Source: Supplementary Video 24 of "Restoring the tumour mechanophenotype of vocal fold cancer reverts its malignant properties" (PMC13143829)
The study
The authors compare cell lines derived from patients with early (T1) and advanced (T3) vocal fold cancer with non-cancerous HaCaT keratinocytes. They study adhesion, movement and responses to mechanical stimuli, and test what blocking laminin-binding integrins does to cell sheets.

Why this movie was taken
It is the control antibody condition for the T1 line (UT-SCC-11, human glottic laryngeal cancer) in a set of monolayer movies; the companion movies use antibodies that block integrins α3, α6, α3 plus α6, or β1. The cells form a monolayer on plastic coated with collagen I and fibronectin, in growth medium with anti-IgG antibody (10 µg/ml). Single panel, label-free greyscale transmitted light, with no fluorescent marker. Incucyte S3, ×20, one image every 10 min for a stated 24 h; the printed clock runs from 0 h to 22 h 40 min in the usable frames. No scale bar is visible. Movies of this set were analysed by particle image velocimetry.

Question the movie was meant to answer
How do cells in a T1 monolayer move over about a day, how far is the movement of neighbouring cells related, and does this change with time?

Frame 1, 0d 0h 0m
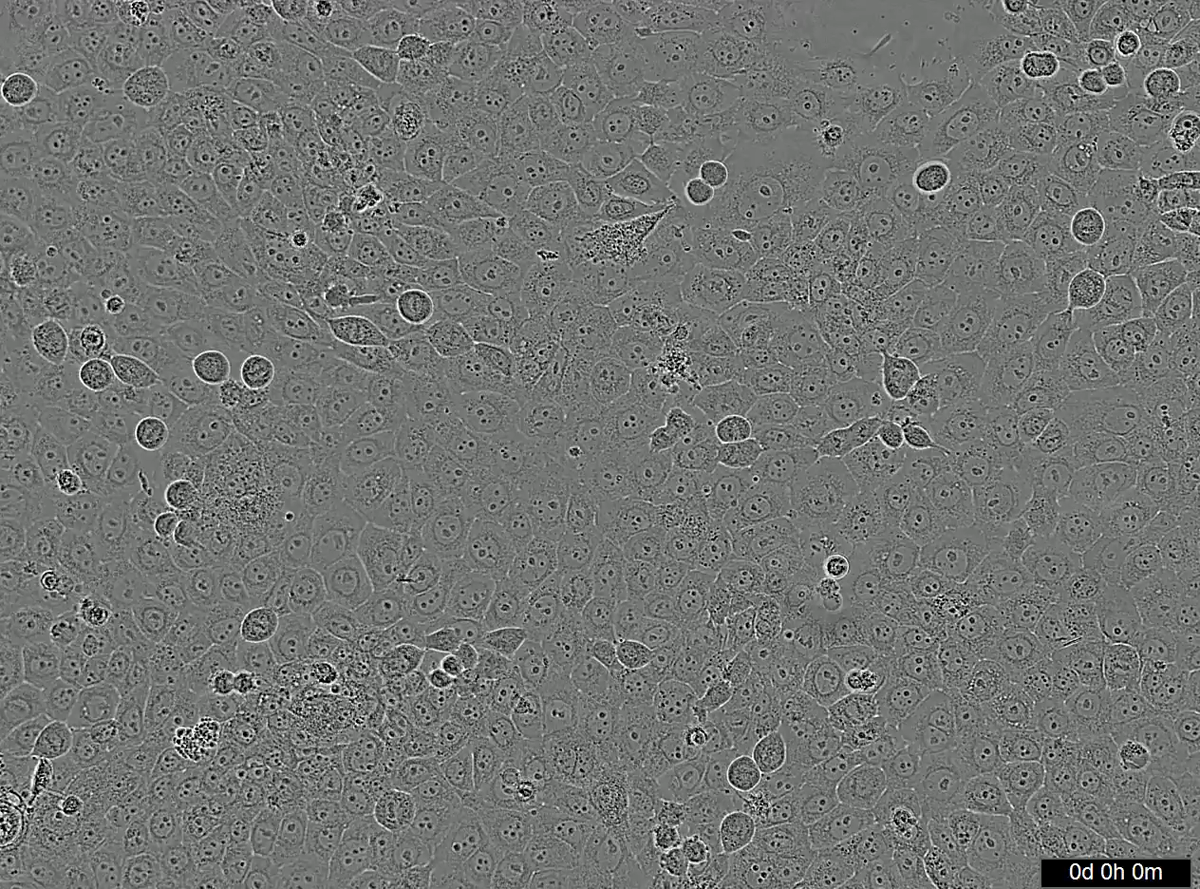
The UT-SCC-11 cells are early-stage glottic carcinoma keratinocytes that still build an epithelial sheet. In such sheets, cadherin junctions tie neighbours together and couple their actomyosin, while integrins grip the matrix below: β1 integrins bind the supplied collagen and fibronectin, and α3β1 and α6β4 bind laminin, which keratinocytes typically secrete beneath themselves. Whether cells crawl singly, stream as groups or jam in place depends on the balance of traction, adhesion and crowding. The control IgG should block none of these integrins, so this movie sets the baseline for how far neighbours move together and whether that changes over a day.

The sheet is nearly confluent at the start. Most cells are flat polygons meeting along continuous borders, with nuclei showing prominent nucleoli, as expected of cells making many ribosomes. Packing is uneven: broad, spread cells lie beside smaller, crowded ones, and one gap near the upper edge appears cell-free or covered only by very thin lamellae, giving neighbours room to spread. Smooth, rounded cells on the sheet are probably in mitosis or loosely attached, and the paired ones may be finishing division. Shrunken, lumpy cells are probably dying. Contrast comes from refraction, so junctions and integrins are not seen directly, and one frame cannot show movement.

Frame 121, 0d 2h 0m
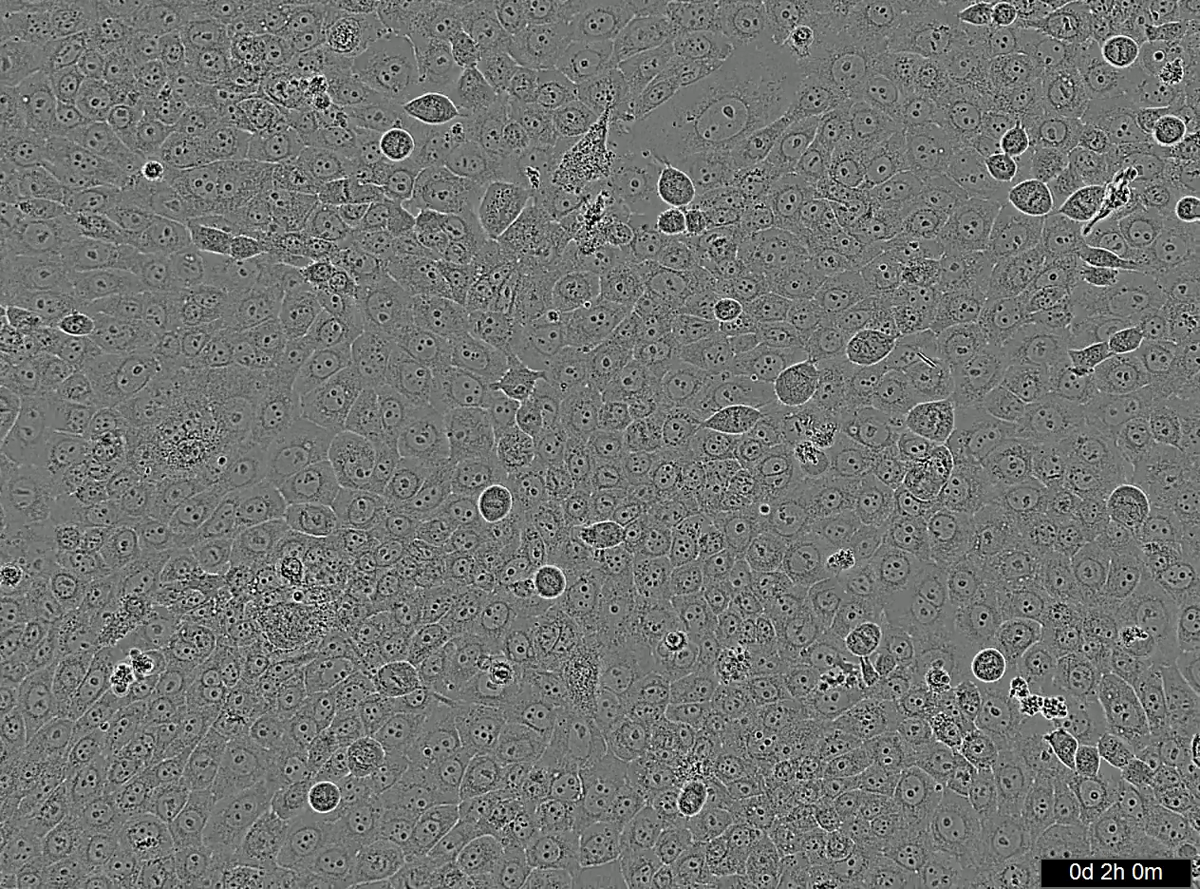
The T1 sheet moves as a joined, fluid tissue that fans out as it goes. Cells on the left drift at about one cell width per hour, going at least as far left as up, whereas cells on the right climb almost straight up at up to one and a half. Directions change gradually between these sides, and borders between neighbours stay closed. A perfectly even shift could be stage drift, but this fan of speeds and directions means that cells must also be flowing past one another. It fits traction on matrix shared through cell–cell junctions, though neither is seen directly. The initial gap is mostly carried out of view, so its closure cannot be judged.

Division confirms that many of the rounded cells were mitotic: two at the right had become pairs by 20 minutes, and their daughters then flattened back into the sheet. Two more cells that round up later have also become pairs by 2 h. Nearby, a blebbing cell breaks into a granular cluster, probably apoptosis. Rounding, division and death all loosen contacts briefly, which may help keep this crowded sheet from jamming.

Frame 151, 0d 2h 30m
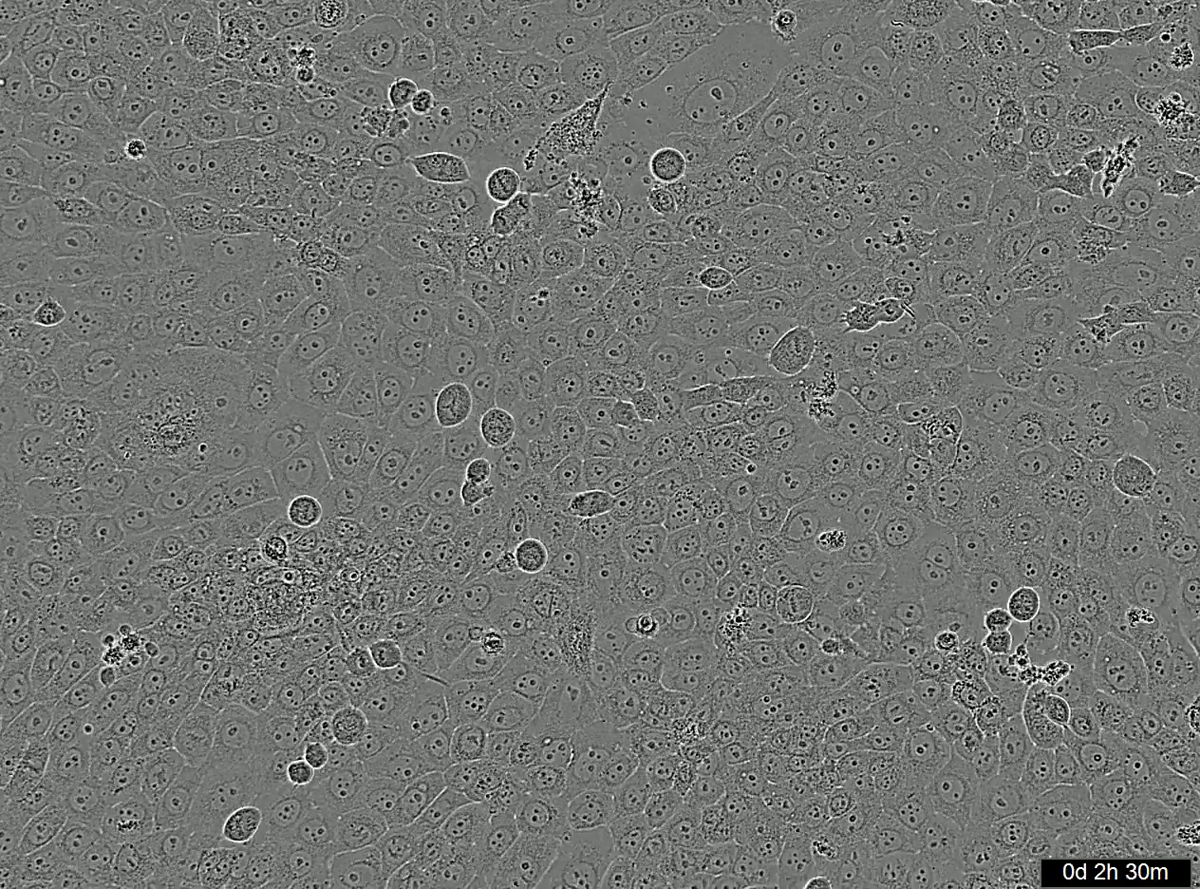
Proliferation keeps rearranging contacts while the T1 sheet goes on moving as a whole. A round cell at the lower right splits into a pair between 2 h 20 and 2 h 30, just as its neighbour finishes rounding up. Nearby, two less rounded cells with visible chromosome plates divide within 10–20 minutes, and their daughters are already flattening by 2 h 30. Rapid respreading probably reflects renewed integrin adhesion, keeping each division's disturbance local and brief. At the upper right, a round cell turns lumpy in the last 10 minutes; this could be death or strong blebbing.

Landmark cells move about half a cell width, now mainly toward the top. Those on the left also slip leftward, whereas several on the right barely do. Shared upward motion could include stage drift, but this difference supports real shear within a connected sheet. Thirty minutes is too short to tell whether coordination is changing.

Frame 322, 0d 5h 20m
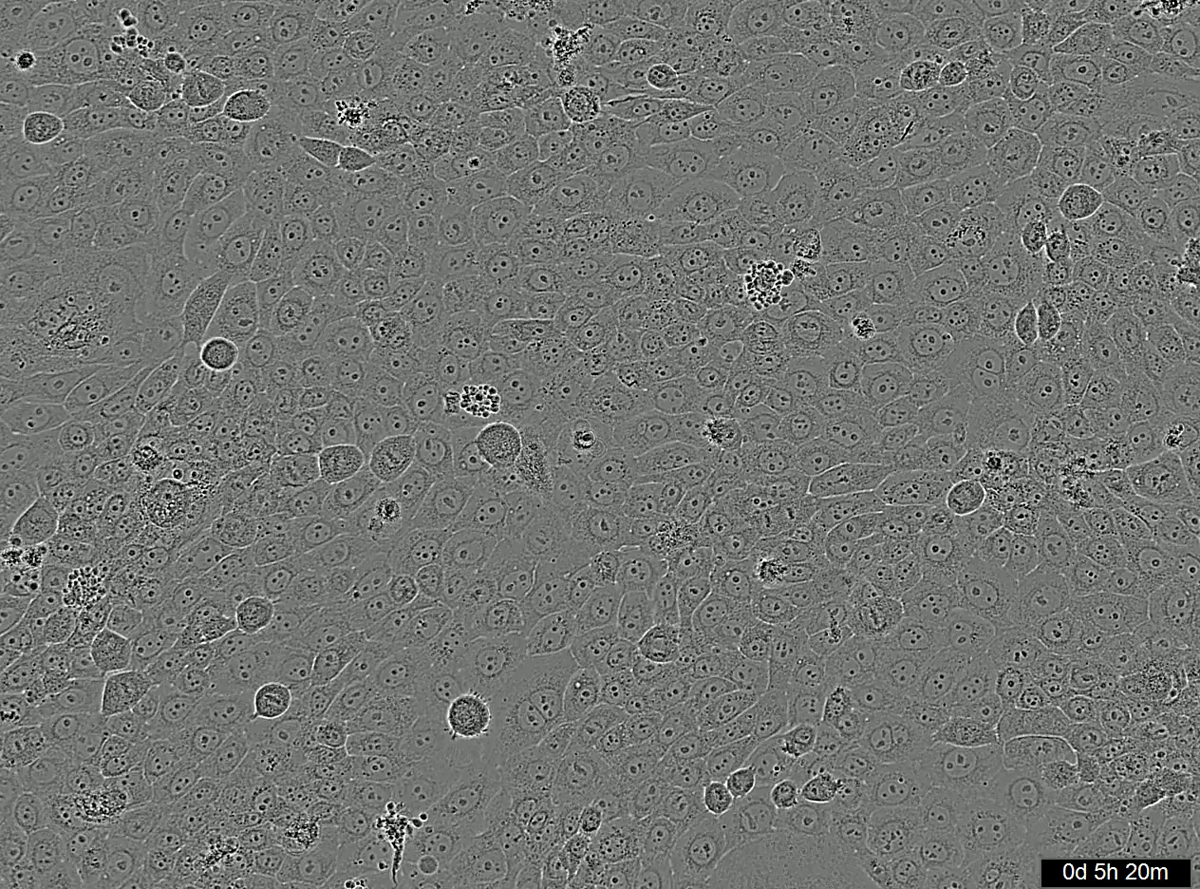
The T1 sheet keeps streaming toward the top as connected tissue, but its parts follow different paths. Over nearly three hours, granular patches at the left go diagonally up and left by about three cell widths, while landmarks right of centre climb about four with little sideways movement. Stage drift alone cannot produce this spread in speed and direction. Neighbours change course gradually and borders stay closed, so forces are probably shared through junctions that can still remodel. There is no sign of slowing or jamming yet.

Turnover continues inside the flow, and one division is abnormal. Near the centre and left, three rounded cells divide by 2h 50m, but the uppermost holds a Y-shaped chromosome array at 2h 30m and cleaves into three daughters instead of two. All three respread by about 3h 20m, so a tripolar mitosis can be completed here; unequal chromosome shares are likely but not visible. The other two cells form ordinary pairs. A fourth, close by, stays round until 4h 50m, then becomes a cluster of vesicles by 5h 0m. It probably died, perhaps after stalling in mitosis, though chromosomes are not clear enough to prove arrest. The surrounding sheet shows no lasting gap.

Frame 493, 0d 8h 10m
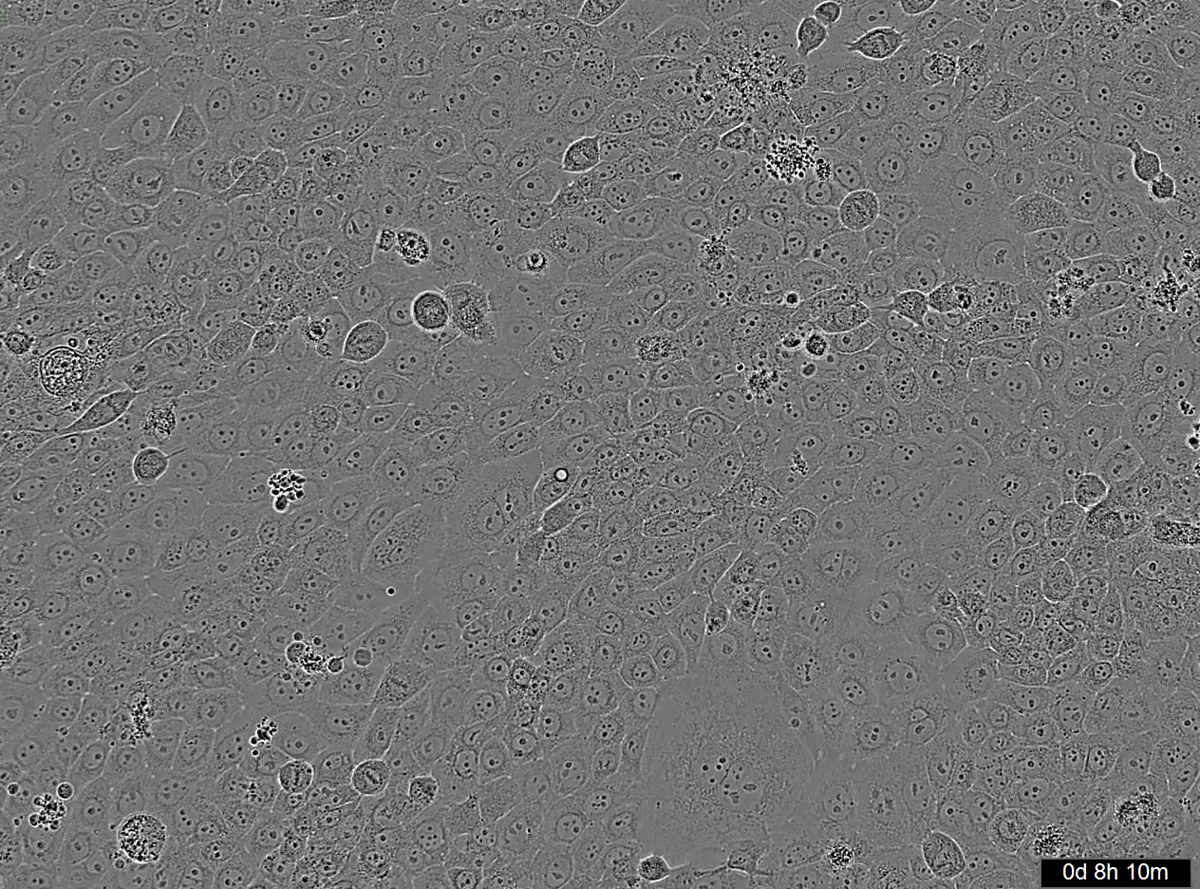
The T1 sheet keeps flowing without jamming: landmarks again advance about four cell widths toward the top. Its parts are coming into line. The left side turns from moving as far left as up to moving mainly up by about 7 h, and cells near the centre lose much of their leftward motion from about 6h 30m, so the spread of headings narrows. Neighbours turn together, as expected if junctions pass on traction locally. A huge, flat cell entering at the lower edge moves with its neighbours; two large nuclei lie side by side within it, so it is binucleate and probably polyploid, from failed division or fusion.

Not every blebbing cell dies. A round cell left of centre with retraction fibres blebs violently by 6h 10m, then flattens by 7h 10m into one large cell, perhaps after mitotic slippage or failed cytokinesis. This weakens death calls based on blebbing alone. Nearby, a cell round since at least 5h 50m becomes a vesicle cluster by 8h 0m, probably dying; another has stayed round throughout, consistent with delayed mitosis or weak attachment. Other rounded cells divide normally, within 30 minutes of last being single.

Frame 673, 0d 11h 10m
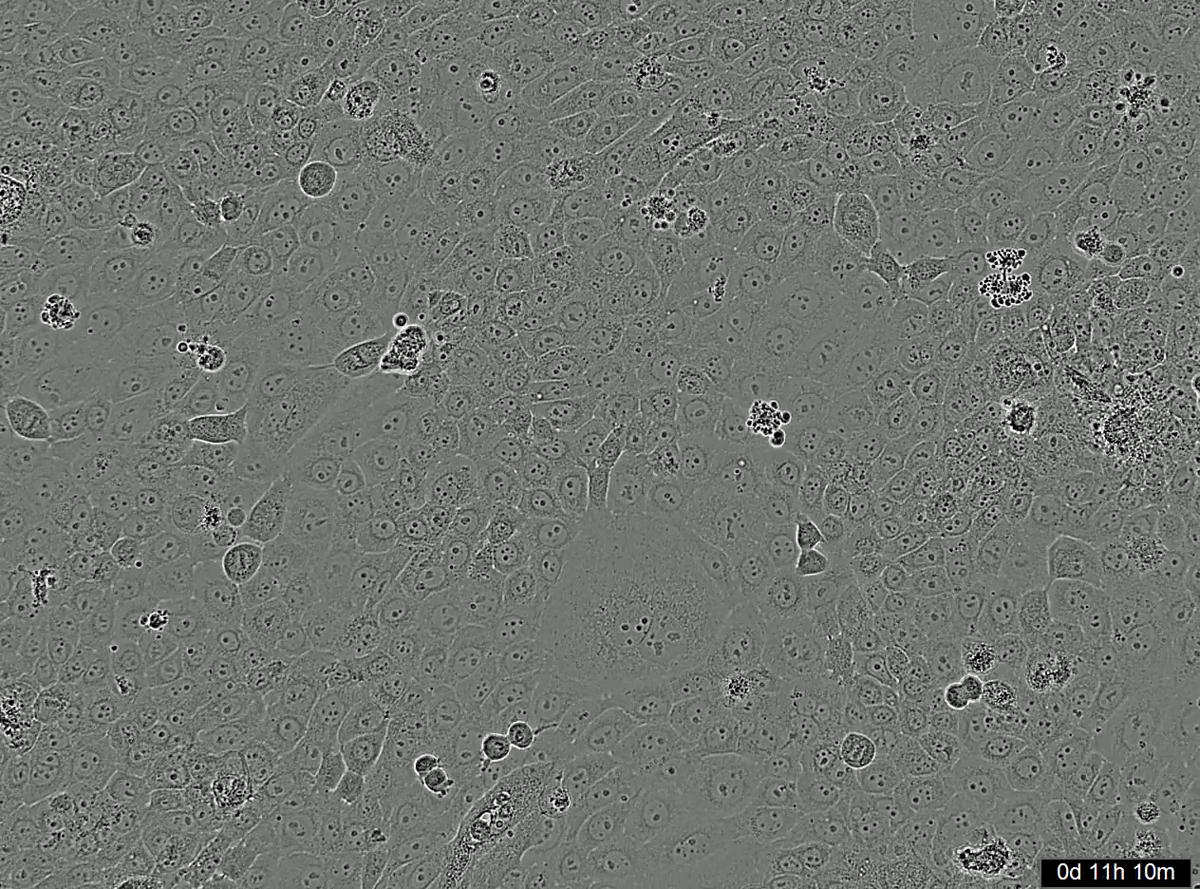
The T1 sheet still flows as joined tissue without clear slowing: landmarks climb about three to four cell widths in three hours. Cells near the centre and lower right have regained a leftward drift, while the upper right moves mostly upward. Direction therefore still varies regionally, and can change with time.

Division outcomes diverge. Left of centre, a cell round since before 8h 10m is partly cleaved into two lobes at 8h 30m, but the furrow regresses and by 9h 0m it has flattened as one cell with a lobed or fragmented nucleus: a failed cytokinesis. At the right, two rounded neighbours show condensed chromosomes at 10h 30m. One becomes flattening daughters; the other, with a branched, possibly multipolar array, cleaves unequally at 11h 0m, and both parts bleb violently by 11h 10m, probably dying as they divide. The long-rounded cell at the left becomes vesicles after 11h 0m, while another left of centre has kept a plate-like chromosome pattern since 8h 10m and stays round, suggesting mitotic delay.

A large, binucleate cell near the centre breaks into vesicles between 9h 10m and 9h 40m, then shrinks to a compact mass. Neighbours occupy its former area without a lasting gap, so the sheet absorbs even a large loss.

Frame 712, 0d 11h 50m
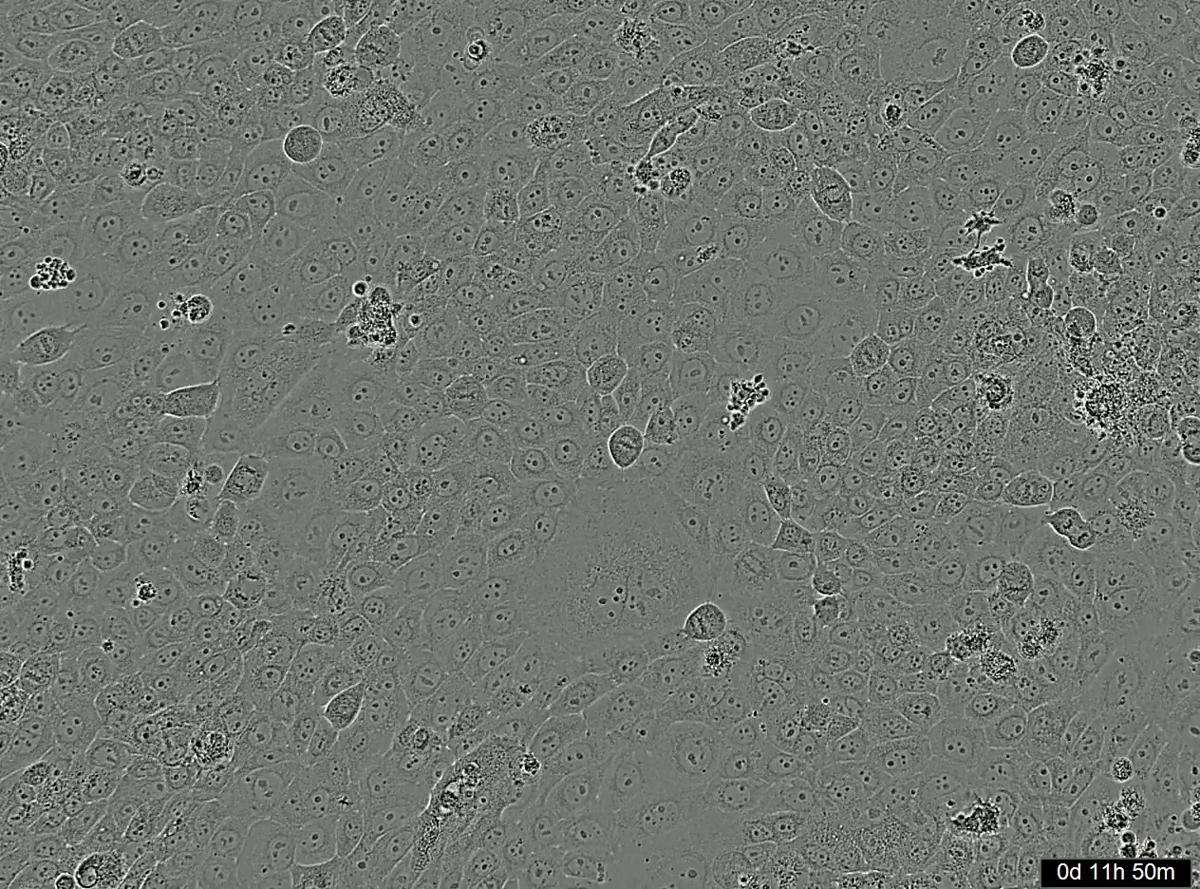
The T1 sheet keeps flowing at roughly its earlier pace, about one cell width in 40 minutes, and its direction is still set regionally. Cells at the far upper right, which had mostly moved upward, now go more leftward than up; those at the left move obliquely, while those around the giant cell still climb. The giant cell stays intact and is carried along, so it does not visibly obstruct the stream.

Mitosis turns over quickly. At the right, a polygonal cell rounds by 11h 20m, shows a chromosome plate by 11h 30m and is furrowing by 11h 50m. Pairs present at 11h 10m in the lower centre have largely respread by 11h 30m, and two cells beside the giant cell have just rounded.

The two bleb clusters from the possibly multipolar division shrink into spiky remnants instead of respreading like their neighbour's daughters, which strengthens the case for death. Left of centre, the compact remains of the dead binucleate cell loosen again into a lumpy vesicle cluster, so compaction was not the end of its breakdown; a living neighbour pressed against them still divides by 11h 30m. The surrounding sheet stays closed.

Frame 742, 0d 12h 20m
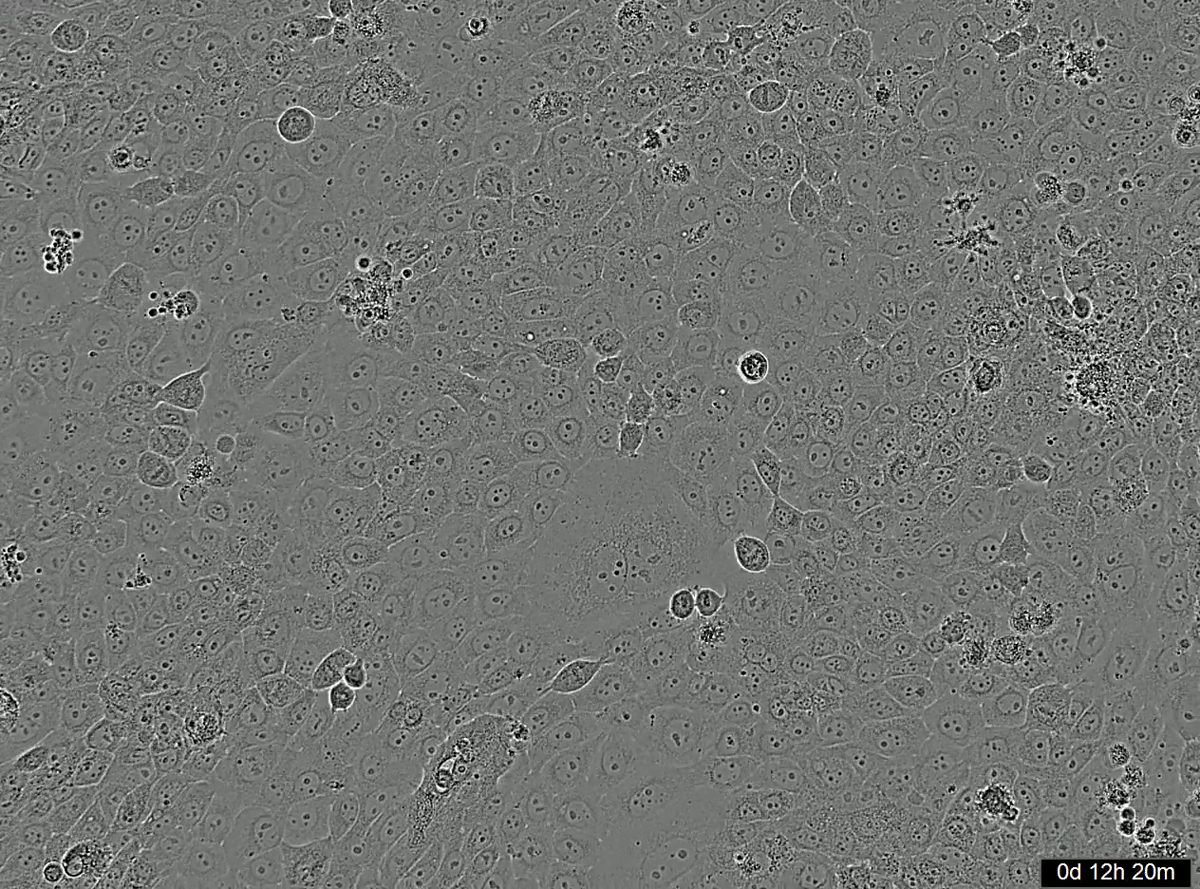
Division now works as a local shuffling force while the T1 sheet still flows upward. For the first 20 minutes every region moves less than before and loses its leftward part by the same amount; tissue would rarely change so evenly, so this is probably a stage shift rather than the sheet slowing. Beneath it the flow remains uneven: the giant cell and its surroundings climb somewhat more than landmarks near the upper edge, and the right side still goes further left than the centre.

Both cells that had rounded beside the giant cell divide: one by 12h 10m, the other by 12h 20m. At the right, one cell goes from metaphase plate at 12h 0m to paired daughters at 12h 10m and flattens by 12h 20m. In the lower centre-left, a plate-bearing cell gives way to three rounded bodies: two are its daughters and the largest is a neighbour already outlined beside it at 12h 10m.

A vesicle cluster just right of centre contracts by 12h 10m into a bright round body, probably a compacting corpse. The spiky remnants at the right lose contrast and radiate thin processes, so disintegration remains likely, but partial respreading cannot be excluded.

